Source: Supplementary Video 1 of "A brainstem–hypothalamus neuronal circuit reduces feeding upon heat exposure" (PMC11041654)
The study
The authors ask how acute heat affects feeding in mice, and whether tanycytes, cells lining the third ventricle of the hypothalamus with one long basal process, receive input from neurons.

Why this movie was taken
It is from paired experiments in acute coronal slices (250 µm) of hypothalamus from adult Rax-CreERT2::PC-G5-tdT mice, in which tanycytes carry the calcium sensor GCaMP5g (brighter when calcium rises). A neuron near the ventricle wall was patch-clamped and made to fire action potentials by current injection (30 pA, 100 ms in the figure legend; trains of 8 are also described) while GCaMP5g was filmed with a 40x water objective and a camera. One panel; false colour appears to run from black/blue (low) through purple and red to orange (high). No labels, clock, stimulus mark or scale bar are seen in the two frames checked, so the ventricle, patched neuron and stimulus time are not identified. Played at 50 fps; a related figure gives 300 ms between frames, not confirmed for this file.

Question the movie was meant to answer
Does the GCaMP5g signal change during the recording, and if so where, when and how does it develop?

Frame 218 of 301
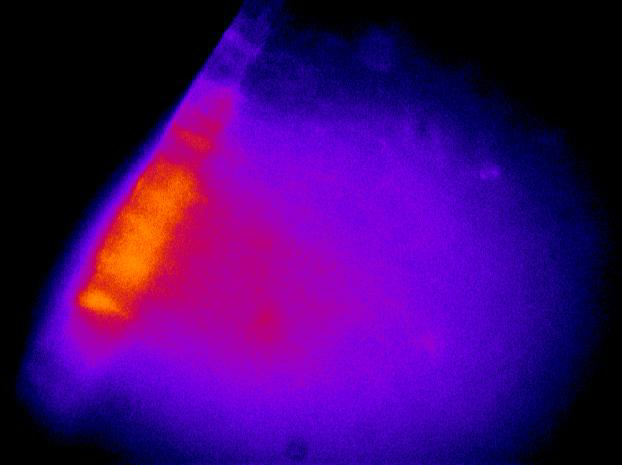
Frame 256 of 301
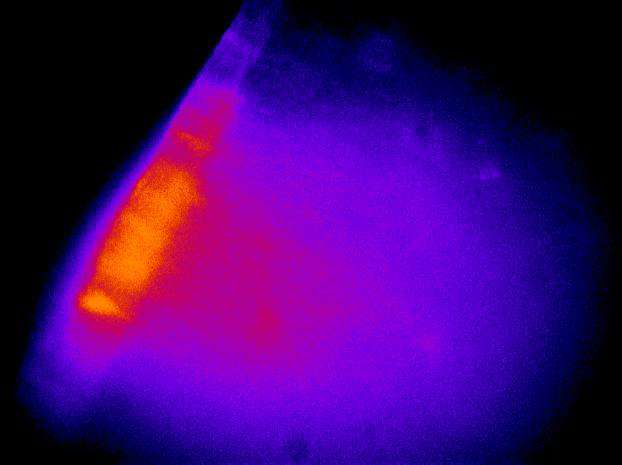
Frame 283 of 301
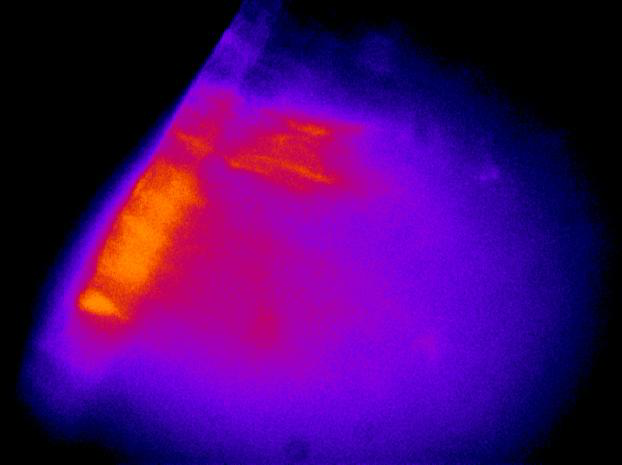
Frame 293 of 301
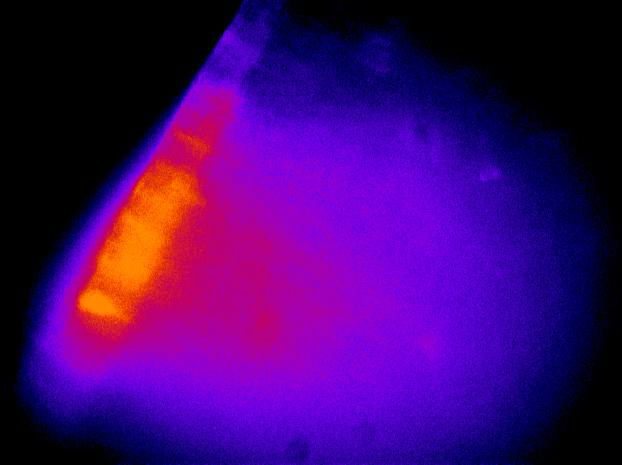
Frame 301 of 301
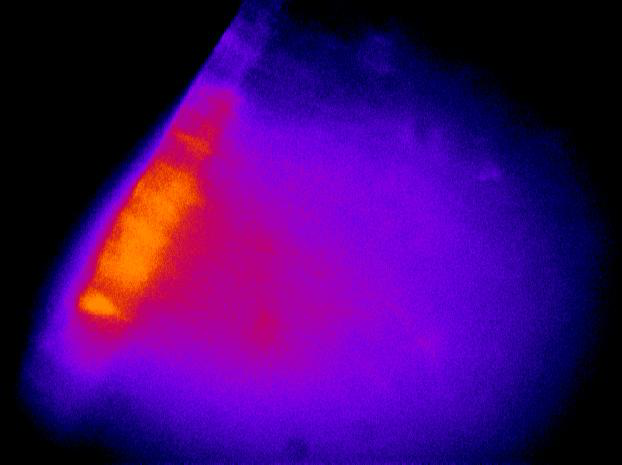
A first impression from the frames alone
A set of long strands fires together in the parenchyma with no matching flare in the presumed tanycyte bodies. Seen: GCaMP5g is faintly and diffusely raised from about frame 276, jumps between frames 281 and 283 in at least two long strands, and is gone by about 288. The neighbouring band hardly changes. Inference: calcium was switched on in processes, as expected if they are a separate signalling compartment or the site of neuronal input. The faint forerunner followed by a jump suggests a threshold for regenerative release or a burst of input. It is the most striking parenchymal event and is not explained by the background.

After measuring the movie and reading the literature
Hypothalamic fibres flash calcium while wall cells stay quiet
Once in one mouse hypothalamus recording, a group of long, parallel fibres beneath the ventricle lining brightened with calcium for about four frames while the lining cells in view hardly changed; the source paper already shows this event as its example response to a firing neuron, without remarking on the quiet cell bodies in the passages read.

What could not be tested comes first: no strand can be traced to a cell body, the red tanycyte label is not shown, and there is no spike record. Everything rests on one event, 1 of 10 transients in this movie, and 0 of 4 other distinct movies opened show a strand bundle.

The event itself is real. The strands rise faintly from frame 276 (about five times the resting noise), jump between 281 and 283, and are back near rest by 288. The forerunner sits in the middle of the lower strand and the centre of the domain, not at the wall end or clearly on the upper strand. The main rise begins there too, then reaches the wall-side ends and the upper strand about a frame later. The wall layer beside it gains about 2%, the strands 56-130%. With blur removed, the wall body in line with the lower strand shows no clear rise as the strands peak; one spot of three is slightly up two frames later. The same measurement sees a wall flare at frames 29-37, so the quiet is meaningful.

Length, parallel course and orientation suit tanycyte basal processes. But a single labelled parenchymal cell could make a domain of this size: Video 2 contains a round body off the wall with a process, and the driver can mark a few parenchymal cells after embryonic induction. Body and process are not always separate either: the transient at 105-113 lies in the wall layer and extends into a process.

The cause is open. Nine other transients appear elsewhere in the movie. Video 3, with the AMPA-receptor blocker, shows none, which agrees with the authors but is one recording.

The source paper already holds the core. Its Fig. 3d response image is this event, and its text says waves begin in one filament and spread to neighbours. The plotted trace has a shoulder before the peak. What I did not find said is that the bodies stay quiet, or that a forerunner precedes the jump. Retinal Muller glia show process events without the stalk, so the idea is not new in kind.

Two cautions: in Fig. 3d the arrows stand about 14 and 20 frames before the peaks, some 4 and 6 seconds, hard to square with a 305 ms lag unless defined differently; and Videos 7 and 9 decode to identical frames here.

Verdict: observation confirmed, n = 1; local process signalling partly supported; threshold and synaptic site untested. A decisive test is dye-filled single tanycytes, body and process imaged together, with a time-stamped stimulus.

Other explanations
1. One Rax-lineage parenchymal cell (astrocyte-like, or a tanycyte with its body off the wall), 0.28. For: one compact domain of about 80 x 57 um (my estimate, 0.48 um per pixel from the Fig. 3d bar), half-maximum area equal to a 42 um disc; forerunner in its middle; a labelled round body off the wall in Video 2; driver paper reports a few labelled parenchymal cells, some GFAP+, after embryonic induction. Against: parallel strands over 100 px long, no visible body. 2. Whole tanycytes fire with bodies out of the focal plane, 0.15. For: widefield, thick slice. Against: apparently deep diffuse events were detected (178, 198) but no diffuse wall flare here. 3. Separate question: spontaneous rather than evoked, about 0.5. For: nine other transients at other sites; two stimuli plotted in the paper; 4-6 s from arrow to peak. Against: authors mark stimuli; Video 3 is silent with NBQX (n = 1). 4. Artefact, below 0.02: far control +1.0 on 80 or less, no repeated frames.

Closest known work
Nearest: PMC11041654 (source, opened), same event shown and plotted. Left as new: only the measured quiet of wall bodies and the mid-strand forerunner, in one event. PMC8806189 (opened in part): Muller glia, a related radial glia, show neuron-driven calcium events in lateral processes often without the stalk; same idea, different tissue, age and imaging. PMC3974648 (opened in part): Rax-CreERT2 driver, a few labelled parenchymal cells after embryonic induction; supports rival 1. PMC5363357, PMC5681271, PMC7322081 (abstracts only): tanycyte responses to sweeteners and amino acids involving ATP; tanycyte-to-neuron signalling. PMC6275304 (abstract start only): connexin-43 coupling of tanycytes, a possible route for spread.

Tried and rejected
Looked for a matching wall flare at 13 sites and, with blur removed, in the wall body in line with the lower strand: none clear; one spot of three reached +2.0 (sd 0.46) at 285, too late and too small to lead the event but not fully silent. Looked for an earlier strand event in kymographs: none seen. Looked for a resting body among the strands: nothing clear. Tried to align movie and plotted trace: intervals differ (251 versus 297 frames). No spread speed claimed, as 300 ms is unconfirmed. Seven literature searches (31 and their set) gave no paper on process-only calcium events in tanycytes.

